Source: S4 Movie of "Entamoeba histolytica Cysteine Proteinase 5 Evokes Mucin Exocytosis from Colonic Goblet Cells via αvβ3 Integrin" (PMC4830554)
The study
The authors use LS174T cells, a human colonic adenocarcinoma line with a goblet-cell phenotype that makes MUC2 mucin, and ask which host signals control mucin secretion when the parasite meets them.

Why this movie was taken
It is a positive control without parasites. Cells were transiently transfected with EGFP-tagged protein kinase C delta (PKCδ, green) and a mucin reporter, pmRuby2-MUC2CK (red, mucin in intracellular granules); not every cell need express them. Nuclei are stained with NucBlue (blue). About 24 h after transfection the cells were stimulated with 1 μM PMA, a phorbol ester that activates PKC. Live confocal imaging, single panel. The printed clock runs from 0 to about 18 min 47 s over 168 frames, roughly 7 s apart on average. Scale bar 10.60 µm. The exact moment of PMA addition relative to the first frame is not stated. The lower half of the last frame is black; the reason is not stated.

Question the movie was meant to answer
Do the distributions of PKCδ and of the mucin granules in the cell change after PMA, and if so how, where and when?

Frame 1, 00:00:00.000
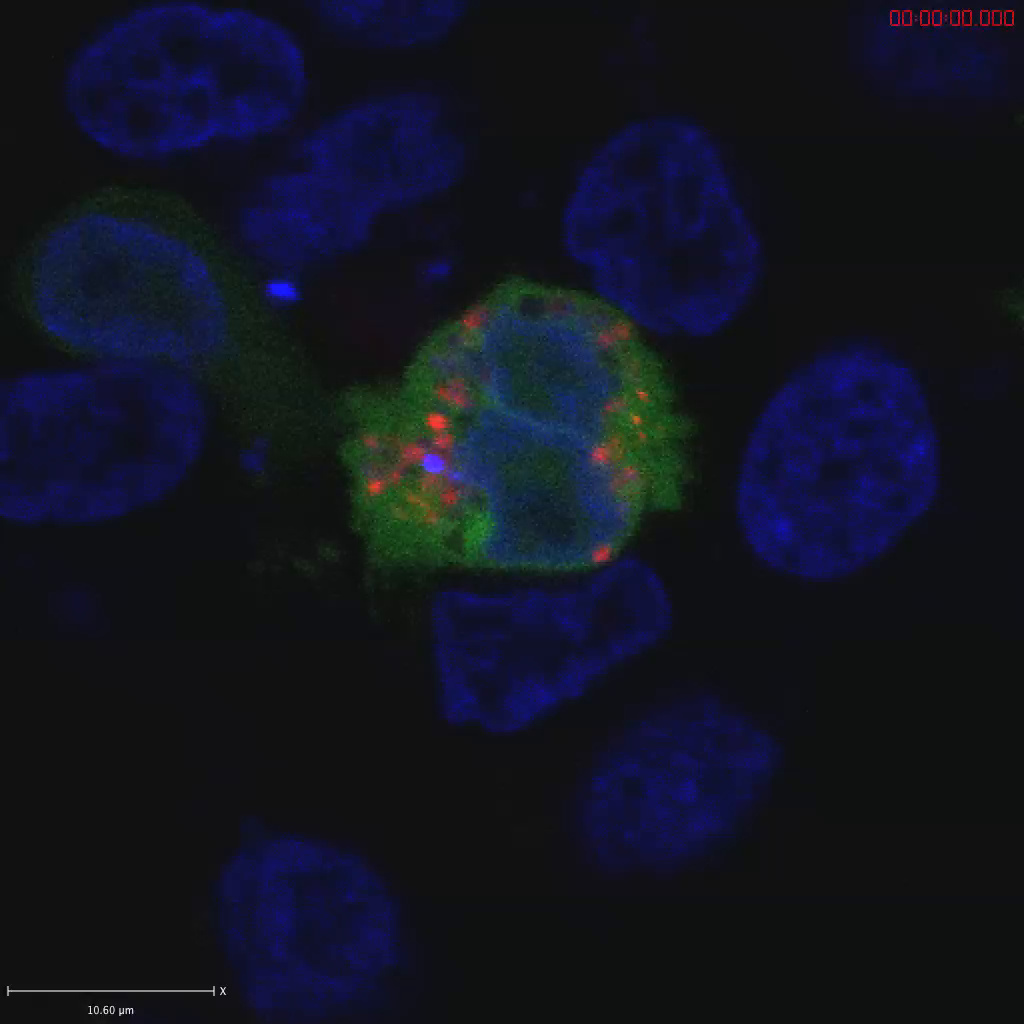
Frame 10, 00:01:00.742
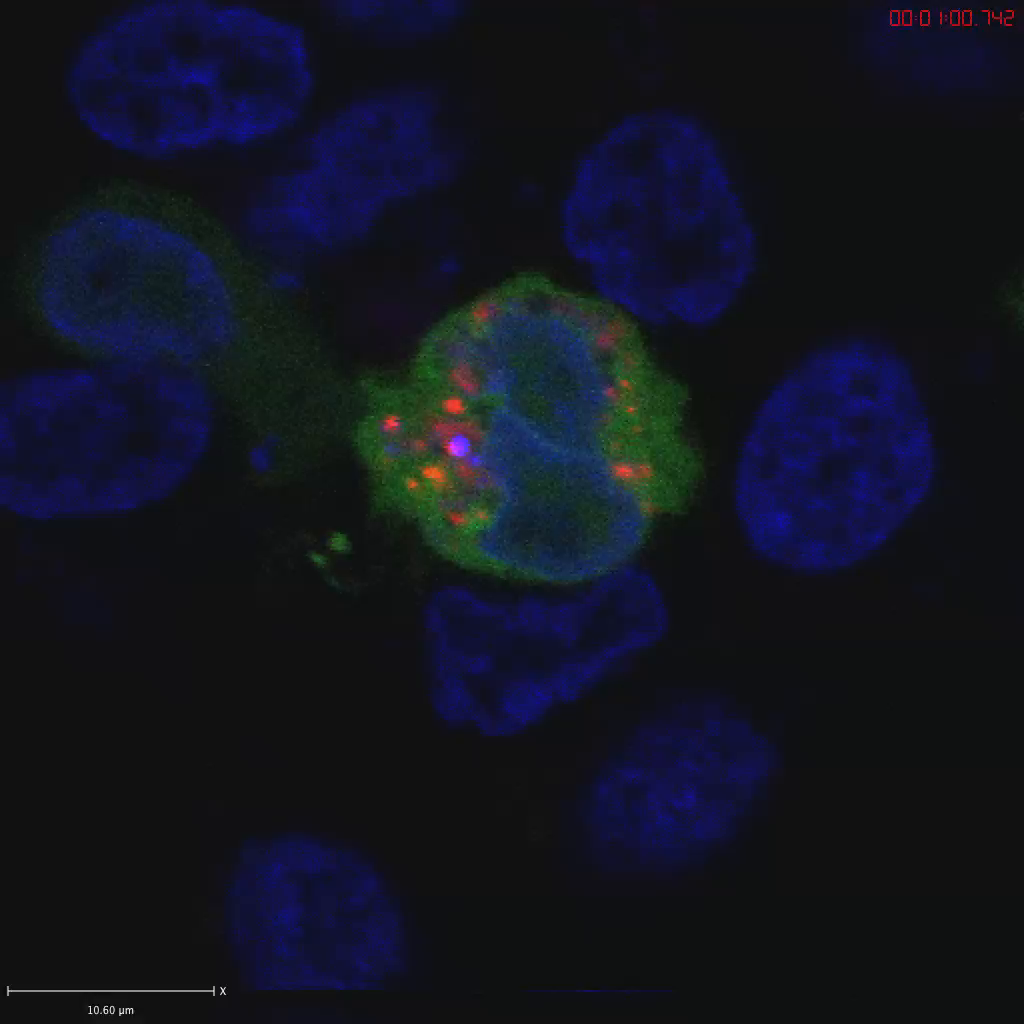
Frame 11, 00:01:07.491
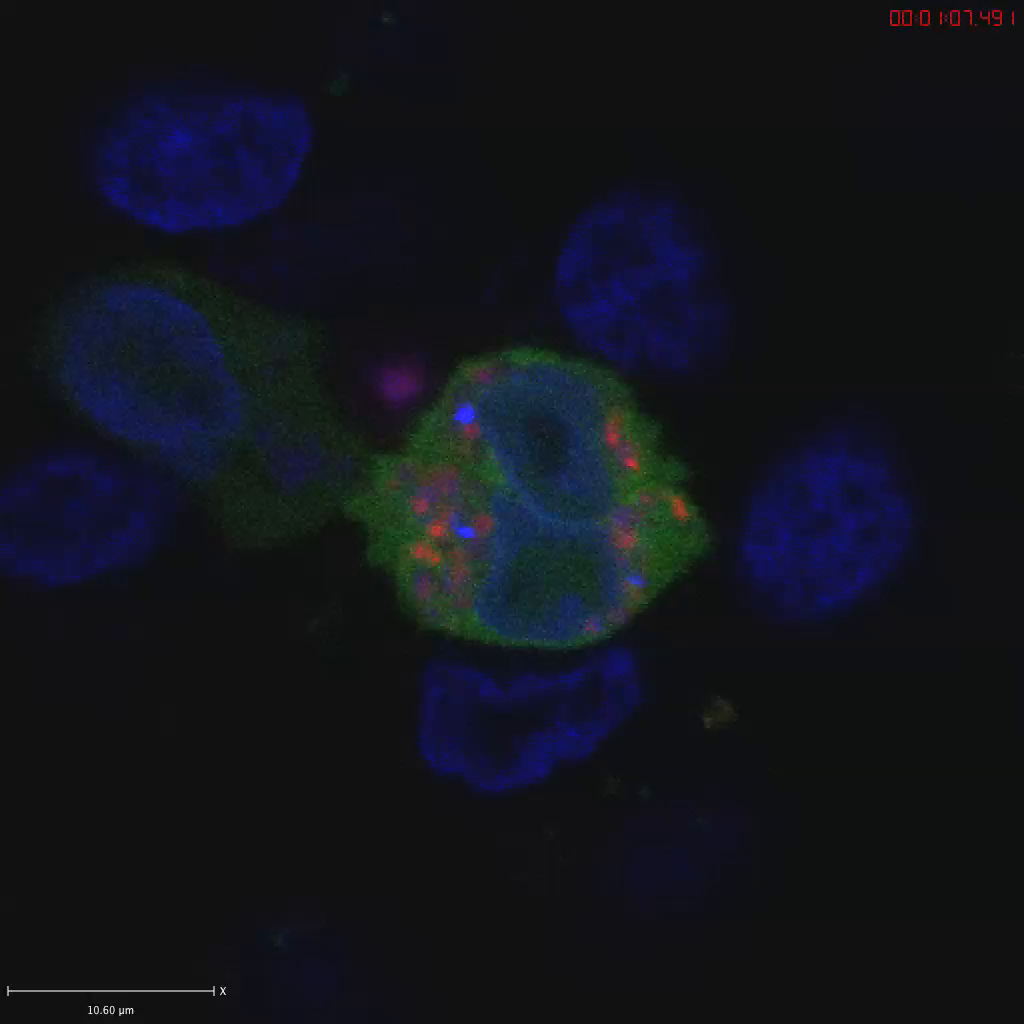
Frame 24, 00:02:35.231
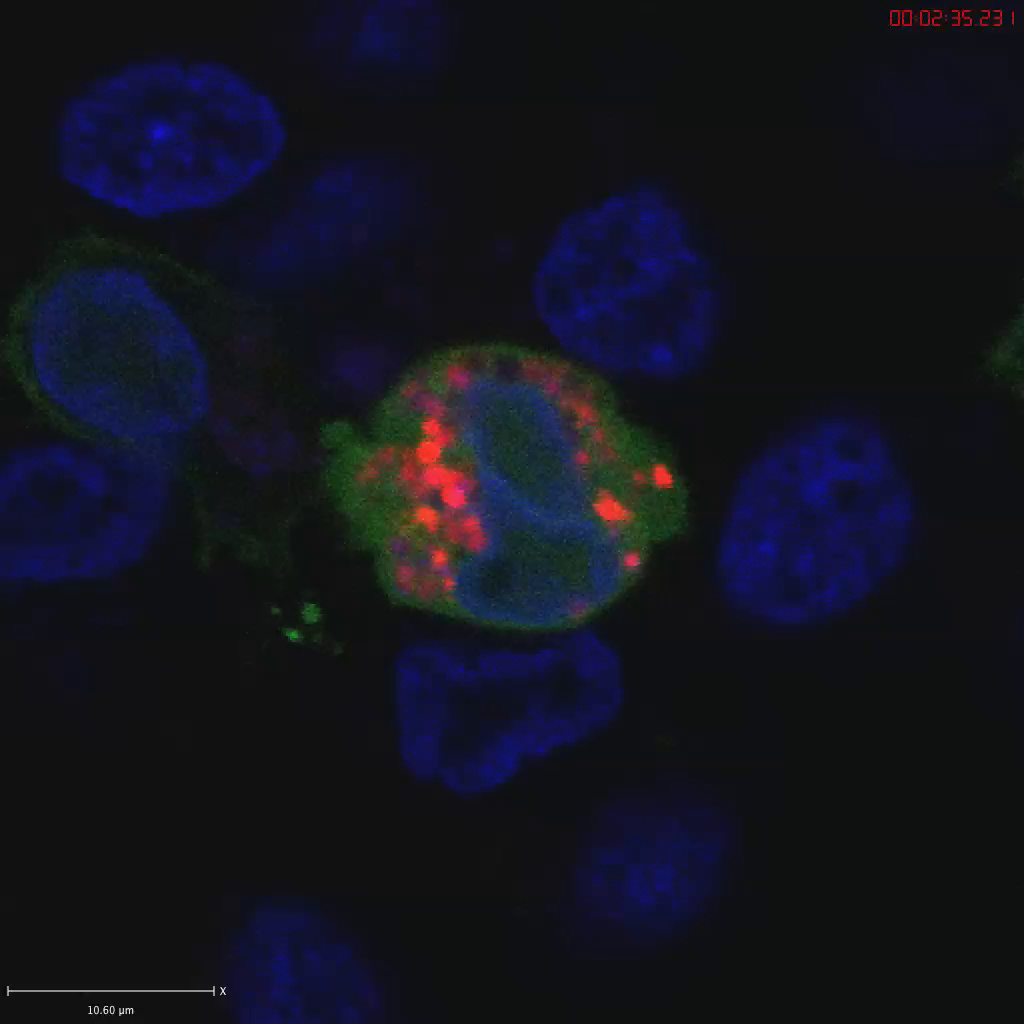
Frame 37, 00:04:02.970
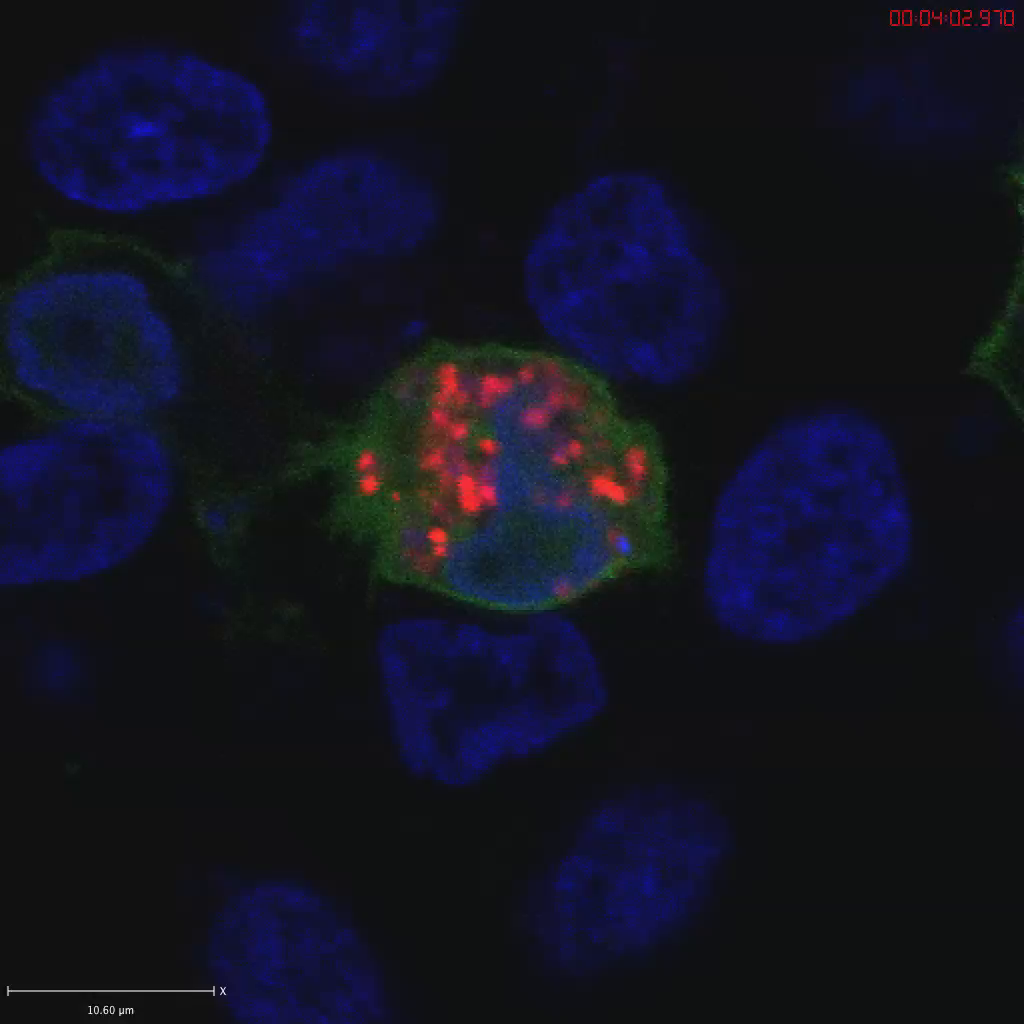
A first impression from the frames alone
Granules become bright and stay bright even after the section returns to nearly its earlier view. The MUC2CK signal jumps after the stage and focus disturbance. By frames 24-29 both nuclear bodies and their seam are in view again, much as in frames 1-10, yet the granules remain clearly brighter and look larger. PKCδ does not brighten in step, so focus alone is a weak explanation. One guess is loss of granule acidity or mucin unpacking, since red proteins can be dim in acidic granules. A change of red laser or gain at PMA addition is the main rival.

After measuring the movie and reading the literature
Red mucin granules brighten soon after a jolt
In one cell in one movie, 14 of 18 mucin granules that could be paired were more than 1.5 times brighter 40 seconds later in nearly the same optical section, but a change in the red laser could not be tested and the cause is unknown.

The limits come first. This is one cell in one movie; the time of PMA addition, the laser settings and a vehicle control are missing, and the only published test I found of mRuby2 in secretory granules speaks against an acidity effect.

What is seen is a real rise in red signal. The first reader's comparison of frames 24–29 with 1–10 is unsound because the cell's section differs. A better comparison is frame 11 with frame 17: after the jolt the focus drifts off and returns, so that neighbouring nuclei match at r=0.98 and the same seam and granule layout are visible. The cell's own match is lower, 0.81 in green and 0.90 in blue, so the plane is nearly, not exactly, the same. Of 18 granules paired between these frames, 14 became more than 1.5-fold brighter (median 2.1); in the adjacent control pair 3 of 25 did. However, 15 granules in frame 11 and 23 peaks in frame 17 had no partner, so some entry of other granules is likely. Summed red rises 2.7-fold and holds over frames 18–30 while the plane moves on. EGFP at granules does not rise.

Timing is suggestive only. The red rise is mostly over by frame 16. PKCδ at the rim peaks near frame 49, but its first small rise (0.58 to 0.62) falls in the same frames. No causal order can be claimed.

The cause is untested. Higher detector gain is unlikely: noise at equal brightness is not raised in most bins, and two extracellular bodies do not brighten. Stronger red laser light remains open: scaling is nearly linear, and red in the granule-free nucleus rises 1.4-fold. Among biological readings, granule deacidification or mucin unpacking would fit the blue dye dimming at granules, but bright blue partly recovers and puncta move. With pKa 5.3 and granule pH about 5.4 I would expect at most about 1.8-fold, and neutralised NPY-mRuby2 granules did not brighten.

The source paper reports PKCδ translocation and granules at the membrane, not brightening; Figs 5, 6 and S2 do not show it. The nearest paper, from the same group, saw a green pH probe brighten at MUC2 granules after amoebae, with mRuby2 falling. What would be new is a rise of MUC2-mRuby2 itself. I confirm the observation in this cell and leave the mechanism undecided; metadata and a timed vehicle addition would settle it.

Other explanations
Raised red (561 nm) laser power, about 25%, untested. FOR: near-linear 2.5x scaling of pixel quantiles; nuclear-core red up 1.4x. AGAINST: spread over several frames; two extracellular bodies not raised, but their excitation is unknown.
Focus, or different granules entering the section, about 20%. FOR: own-section match only 0.81/0.90; 23 unpaired peaks in frame 17; overshoot in 14–16 follows the focal excursion. AGAINST: paired granules rise; summed red stays 28.5–32.0 over frames 18–30 while the plane keeps moving, and was as low before the jolt as in 11–12 despite the plane change.
mRuby2 photophysics (room light, photoswitching) or temperature, about 10%: untested; the search did not decide it.
Red detector gain, about 5%. AGAINST: noise at equal brightness 2.41, 3.25, 4.23, 5.2 in frames 11–12 and 2.26, 3.03, 3.65, 4.65 in 16–23; higher only in the top bins (5.11 to 5.93, 4.5 to 7.27), where granule texture enters. Caveats: compressed video, and frames 1–10 are noisier (3.15–8.17 in the same first four bins), so a settings or compression change at the jolt is possible, although the brightening comes after frame 12.

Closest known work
Nearest: PMC5626970 (opened, passages). Same group, LS174T, same MUC2CK-mRuby2. Same: a granule signal brightens on stimulation. Differs: the rising probe is pHluorin-VAMP8, the stimulus E. histolytica, and MUC2-mRuby2 in the VAMP8 compartment is reported to fall. Left as new: a rise of the MUC2-mRuby2 signal itself around PMA treatment, cause unknown.
PMC4474633 (opened, passages): mRuby2 in neuropeptide granules, pKa 5.3, no change on neutralisation; counts against acidity.
PMC12866826 (opened, passages): goblet-cell alkalinisation and compound exocytosis, whole-cell BCECF, not granule brightness.
PMC7930027 (opening only): pH-sensitive red protein for exocytosis.

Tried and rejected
Frames 24–29 vs 1–10 as focus control: sections differ. Dark background as gain test: clipped and compressed. Row-by-row onset: mixed, z-confounded. Left-cell cluster as a repeat: faint and z-dependent. Granule enlargement: saturation and merging. My earlier claim that PKCδ moves only two to three minutes later: narrowed, since its rim signal begins to rise at the same time. My earlier claim that the cell's section is the same in 11 and 17: weakened to nearly the same. A check failed for memory and was rerun as a check.

